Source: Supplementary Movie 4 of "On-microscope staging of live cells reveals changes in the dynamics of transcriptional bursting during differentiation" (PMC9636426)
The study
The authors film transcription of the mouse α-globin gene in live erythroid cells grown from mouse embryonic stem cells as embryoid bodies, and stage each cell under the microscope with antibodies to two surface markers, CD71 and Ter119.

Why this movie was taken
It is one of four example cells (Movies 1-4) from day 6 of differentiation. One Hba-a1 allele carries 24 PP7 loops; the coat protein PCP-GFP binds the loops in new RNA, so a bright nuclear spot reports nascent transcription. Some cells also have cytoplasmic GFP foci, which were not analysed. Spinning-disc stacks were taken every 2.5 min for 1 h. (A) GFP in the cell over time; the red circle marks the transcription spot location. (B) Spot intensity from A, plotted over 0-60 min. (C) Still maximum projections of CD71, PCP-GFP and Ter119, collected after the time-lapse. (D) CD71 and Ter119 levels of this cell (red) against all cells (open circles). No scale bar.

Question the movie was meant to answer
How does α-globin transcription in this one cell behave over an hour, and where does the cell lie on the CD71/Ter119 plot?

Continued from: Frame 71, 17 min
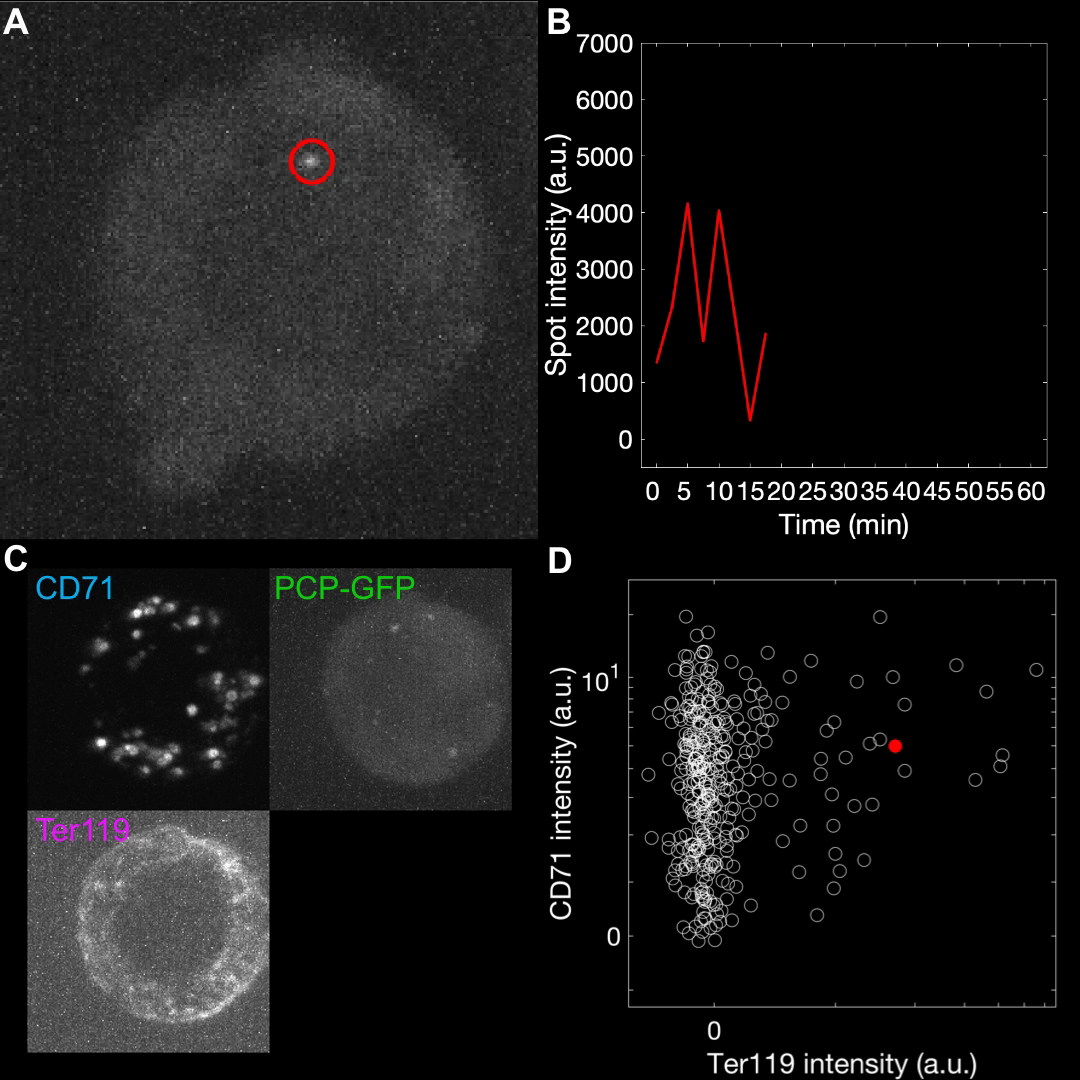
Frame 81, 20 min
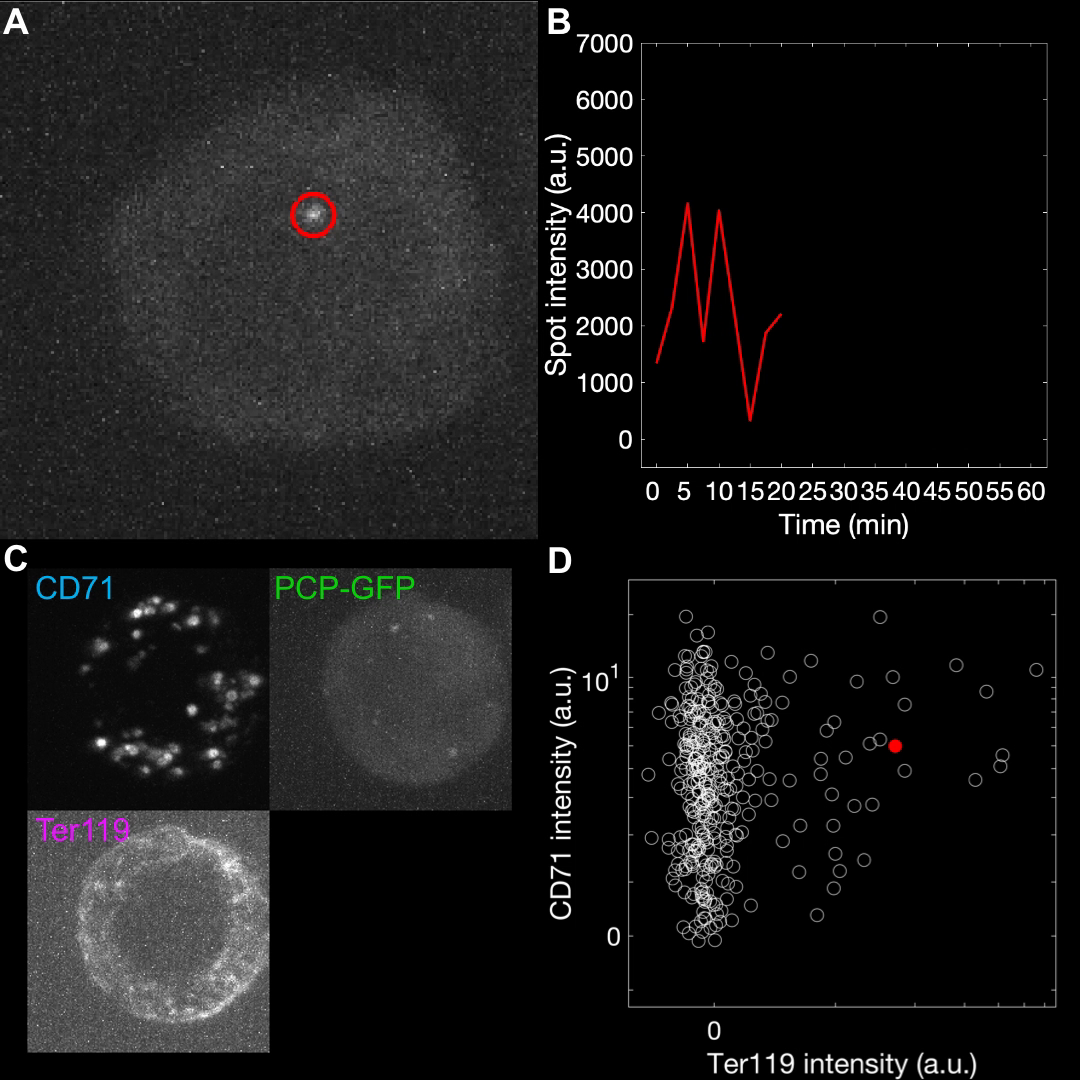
The allele is still transcribing after its restart, but the build-up of nascent α-globin RNA has slowed sharply. The PCP-GFP spot rises only from about 1,870 to 2,210 units, a step small enough to be noise, so initiation and release are probably close to balance. Holding this level still takes new RNA: between 12 and 15 min the gene lost a similar amount in one interval, so without fresh initiation much of the 17 min signal should have gone by now. Slower release could also preserve it, and a brief swing between samples would be missed.

Two successive samples well above the 15 min low make the restart more secure, and so far it looks weaker than the earlier activity, at about half those peaks. Polymerases may be loading less densely, or a stronger burst may still be building.

The cell has withdrawn its protrusion and rounded up, and the locus has shifted in the same direction as the nearby cell edge, with no matching jump in transcription.

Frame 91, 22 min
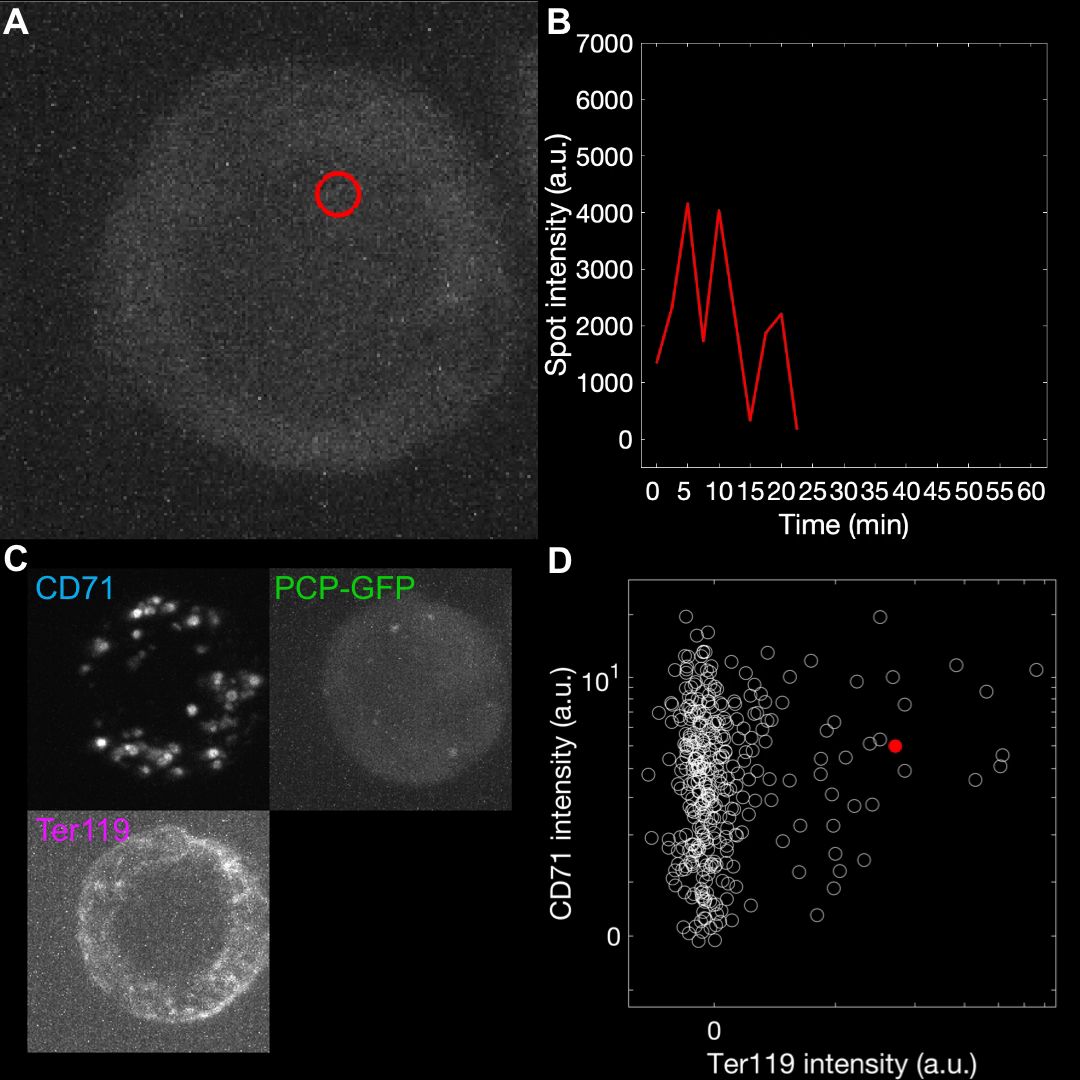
The allele has emptied again: the burst that began after 15 min ended without growing stronger, and α-globin initiation has probably stopped. The PCP-GFP spot falls from about 2,210 to 170 units and can no longer be told from the nuclear haze. Clearing nearly all of it within one 2.5 min step means that most RNA present at 20 min was finished and released within that time, with little replacement. The near-plateau at 20 min was therefore probably the burst's crest, not a stable balance.

This second near-zero sample strengthens the case that the allele truly switches off, and the recent activity looks like a separate, weaker burst lasting roughly 5 min.

The cell has broadened, perhaps by flattening or rising through the imaged planes, and its PCP-GFP-rich cytoplasm now contrasts more with the dimmer nucleus. With no spot to follow, the marked locus position is probably an estimate, so a misplaced or poorly sampled locus remains possible.

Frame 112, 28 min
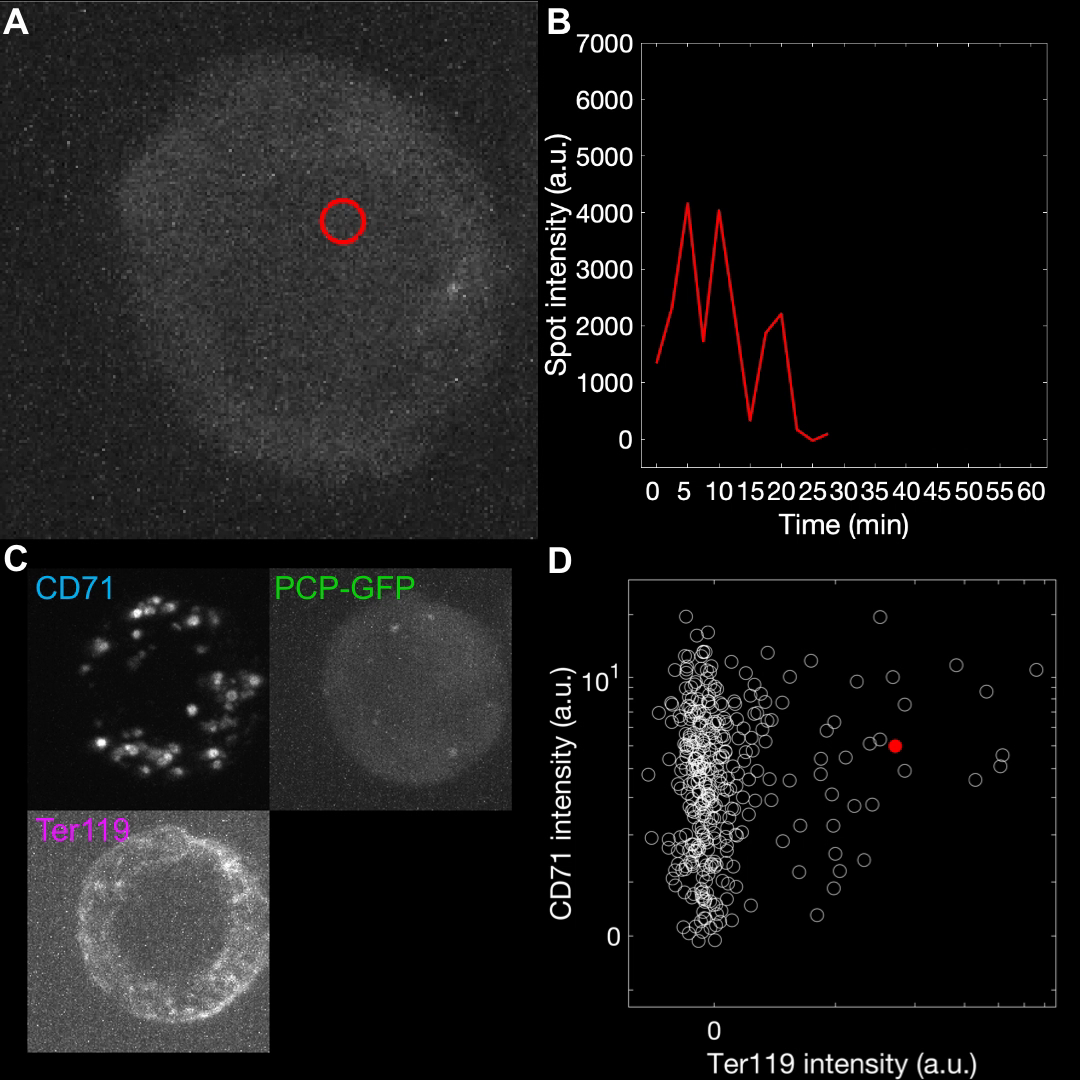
The allele is now staying silent: the promoter has probably stopped initiating α-globin transcription for at least 5 min. PCP-GFP at the tracked locus reads about 170, then close to zero, then about 100 units, with no distinct spot. Since most RNA cleared within 2.5 min at the end of the last burst, any sizeable group of polymerases starting in this period should have shown unless it came and went between samples. The small final rise is within the scatter of these low values and is not a restart.

This gap already outlasts the single low sample at 15 min, so the promoter has probably entered a longer inactive state, though whether it lost activators, enhancer input or another step cannot be seen. The diffuse PCP-GFP persists, so reporter is still available.

A focus has sharpened in the PCP-GFP-rich rim beside the nucleus. It is probably one of the cytoplasmic foci, although a mistracked locus cannot be wholly excluded.

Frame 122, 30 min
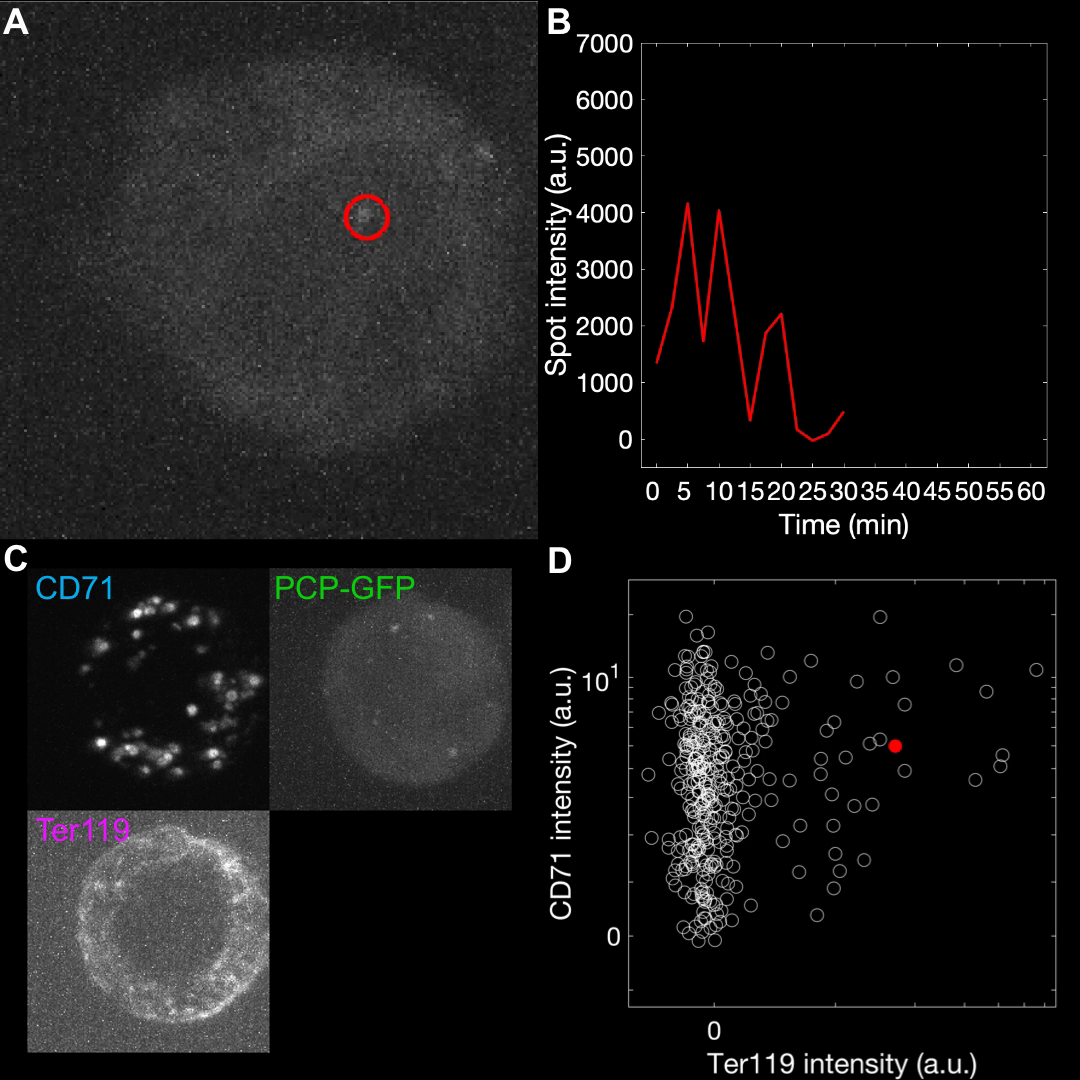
The allele is probably starting to transcribe again after three near-zero samples, from 22 to 28 min. A faint, compact PCP-GFP spot has reappeared at the tracked locus, and its intensity rises from about 100 to 490 units, roughly an eighth of the early peaks. So little RNA suggests that only a few polymerases have initiated, or that the first of a larger group have only recently copied the PP7 loops. The rise is small and rests on one sample, so an isolated, weak firing remains possible, but a visible spot makes it more credible than the change at 28 min. If it holds, the inactive state lasted under 10 min and was reversible.

The bright focus seen at 28 min was probably cytoplasmic. The nuclear spot has returned about half a cell radius from where that focus lay, a bigger jump than this locus has made between any two consecutive samples with a clear spot. That weakens the mistracking concern, though a dim locus could still have been missed during the silence. Another focus now lies close to the cell margin; it is too far from the 28 min focus to be called the same one.

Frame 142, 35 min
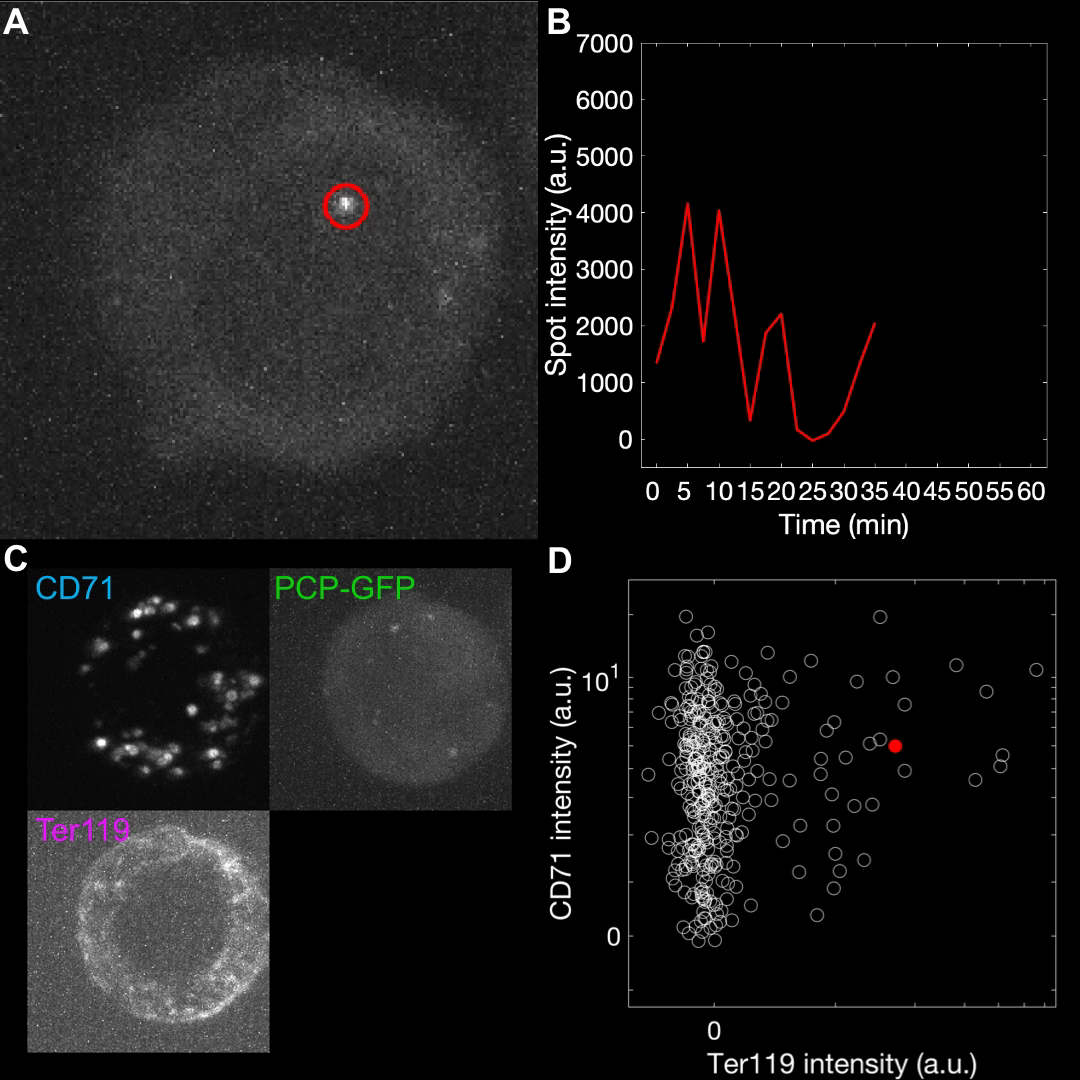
The allele has entered a new burst, so the faint signal at 30 min was its beginning and not an isolated firing. The PCP-GFP spot climbs from about 490 to 1,300 to 2,050 units in two similar steps, while the diffuse PCP-GFP stays much the same. This confirms that the promoter's inactive state was reversible and lasted less than 10 min.

This rise is slower than the refill before 10 min, which added over 2,000 units in one step. Most RNA left within about 2.5 min when the last burst ended, so a constant initiation rate should have levelled off sooner. Polymerases are therefore probably loading more often as the burst proceeds, although slower RNA release could give the same ramp. The spot now matches the 20 min crest, and whether it will exceed it is open.

The spot stays compact within the dimmer nucleus, while weaker foci lie separately in the surrounding rim, which further weakens the mistracking concern.

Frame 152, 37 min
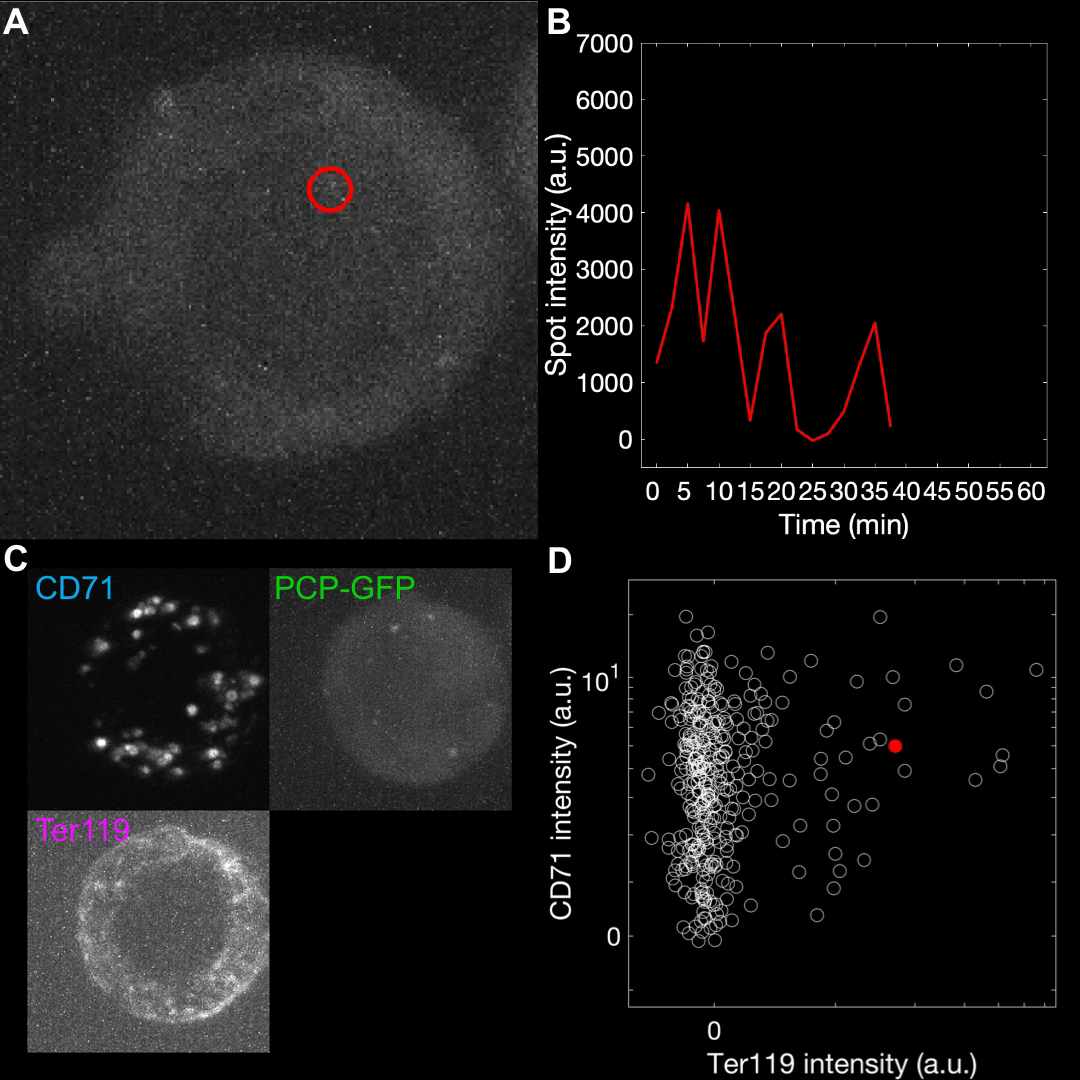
The allele has shut off again: α-globin initiation probably stopped soon after 35 min, and nearly all the RNA at the gene was then released. The PCP-GFP spot falls from about 2,050 to 230 units in one step, leaving only a faint trace in the nucleus, so this burst crested no higher than the one at 20 min.

The burst built over several samples but cleared within 2.5 min, much like the drop after 20 min. Such rapid clearance supports short RNA residence, and so the idea that initiation increased gradually during the rise. RNAs held at the gene and then released together could also produce this shape. Whether this is a short pause, as at 15 min, or another long silence is open.

The cell has pushed out a rounded bulge filled with diffuse PCP-GFP, probably a cortical bleb. Reporter is still plentiful, but with the cell changing shape and the spot so faint, a partly missed locus remains possible.

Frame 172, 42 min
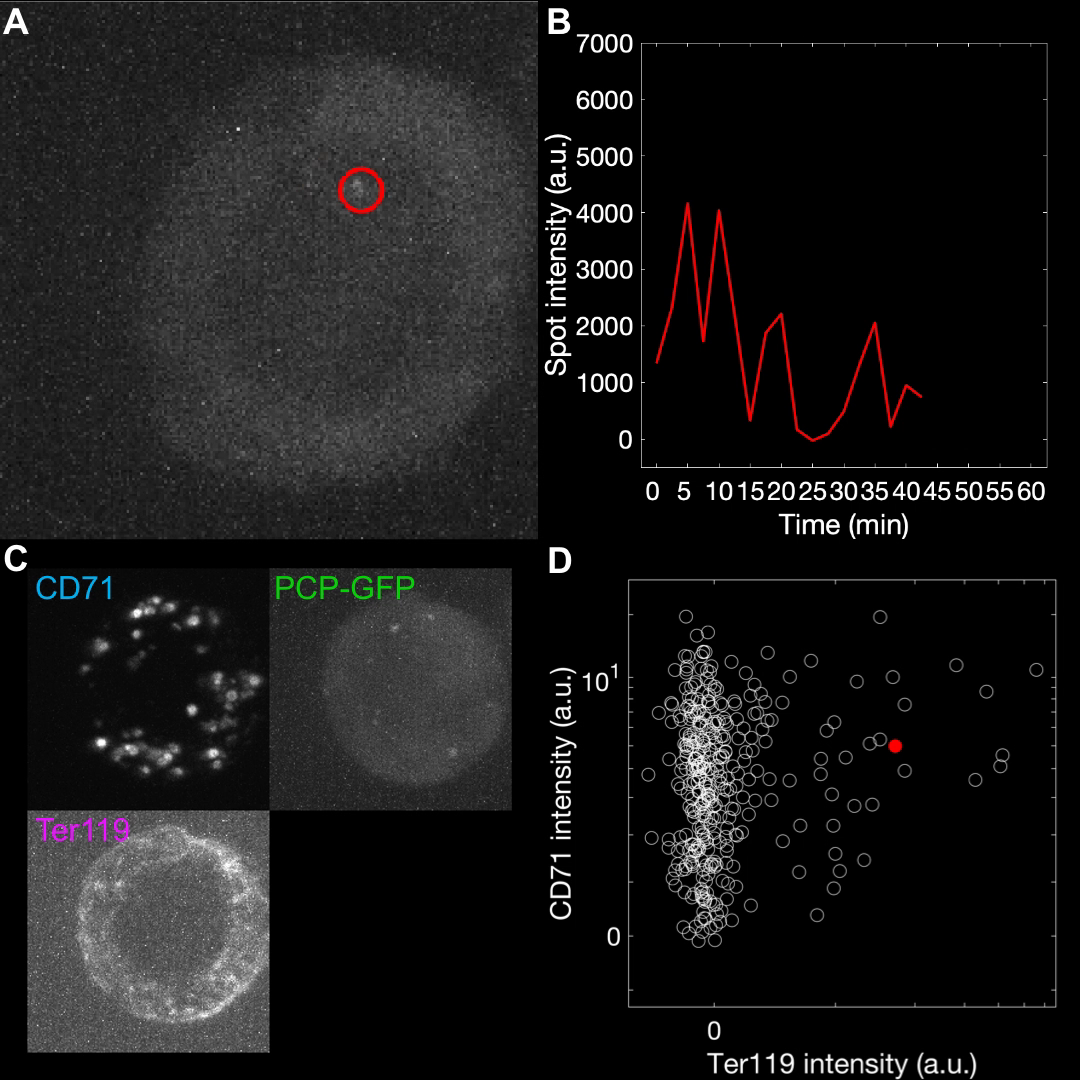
The allele has restarted after only a brief pause, so the 37 min low was not the start of another long silence. The PCP-GFP spot rises from about 230 to 950 units by 40 min as a compact nuclear focus, then eases to about 760. Because RNA at this gene has cleared within about 2.5 min before, holding most of that signal at 42 min probably required continued initiation. At under half of the 20 and 35 min crests, though, this suggests only a few polymerases on the gene. It could be a weak burst of its own or the tail of the last one after a gap.

The small dip is not convincing evidence of decline. The nuclear spot and the foci in the surrounding rim all dim together at 42 min, while the diffuse PCP-GFP hardly changes, so a shift in focus may explain part of it. The bright focus near the margin at 40 min, probably cytoplasmic, leaves only a faint patch in about the same place.

The bleb has been drawn back and the cell has rounded up, without an evident link to transcription.

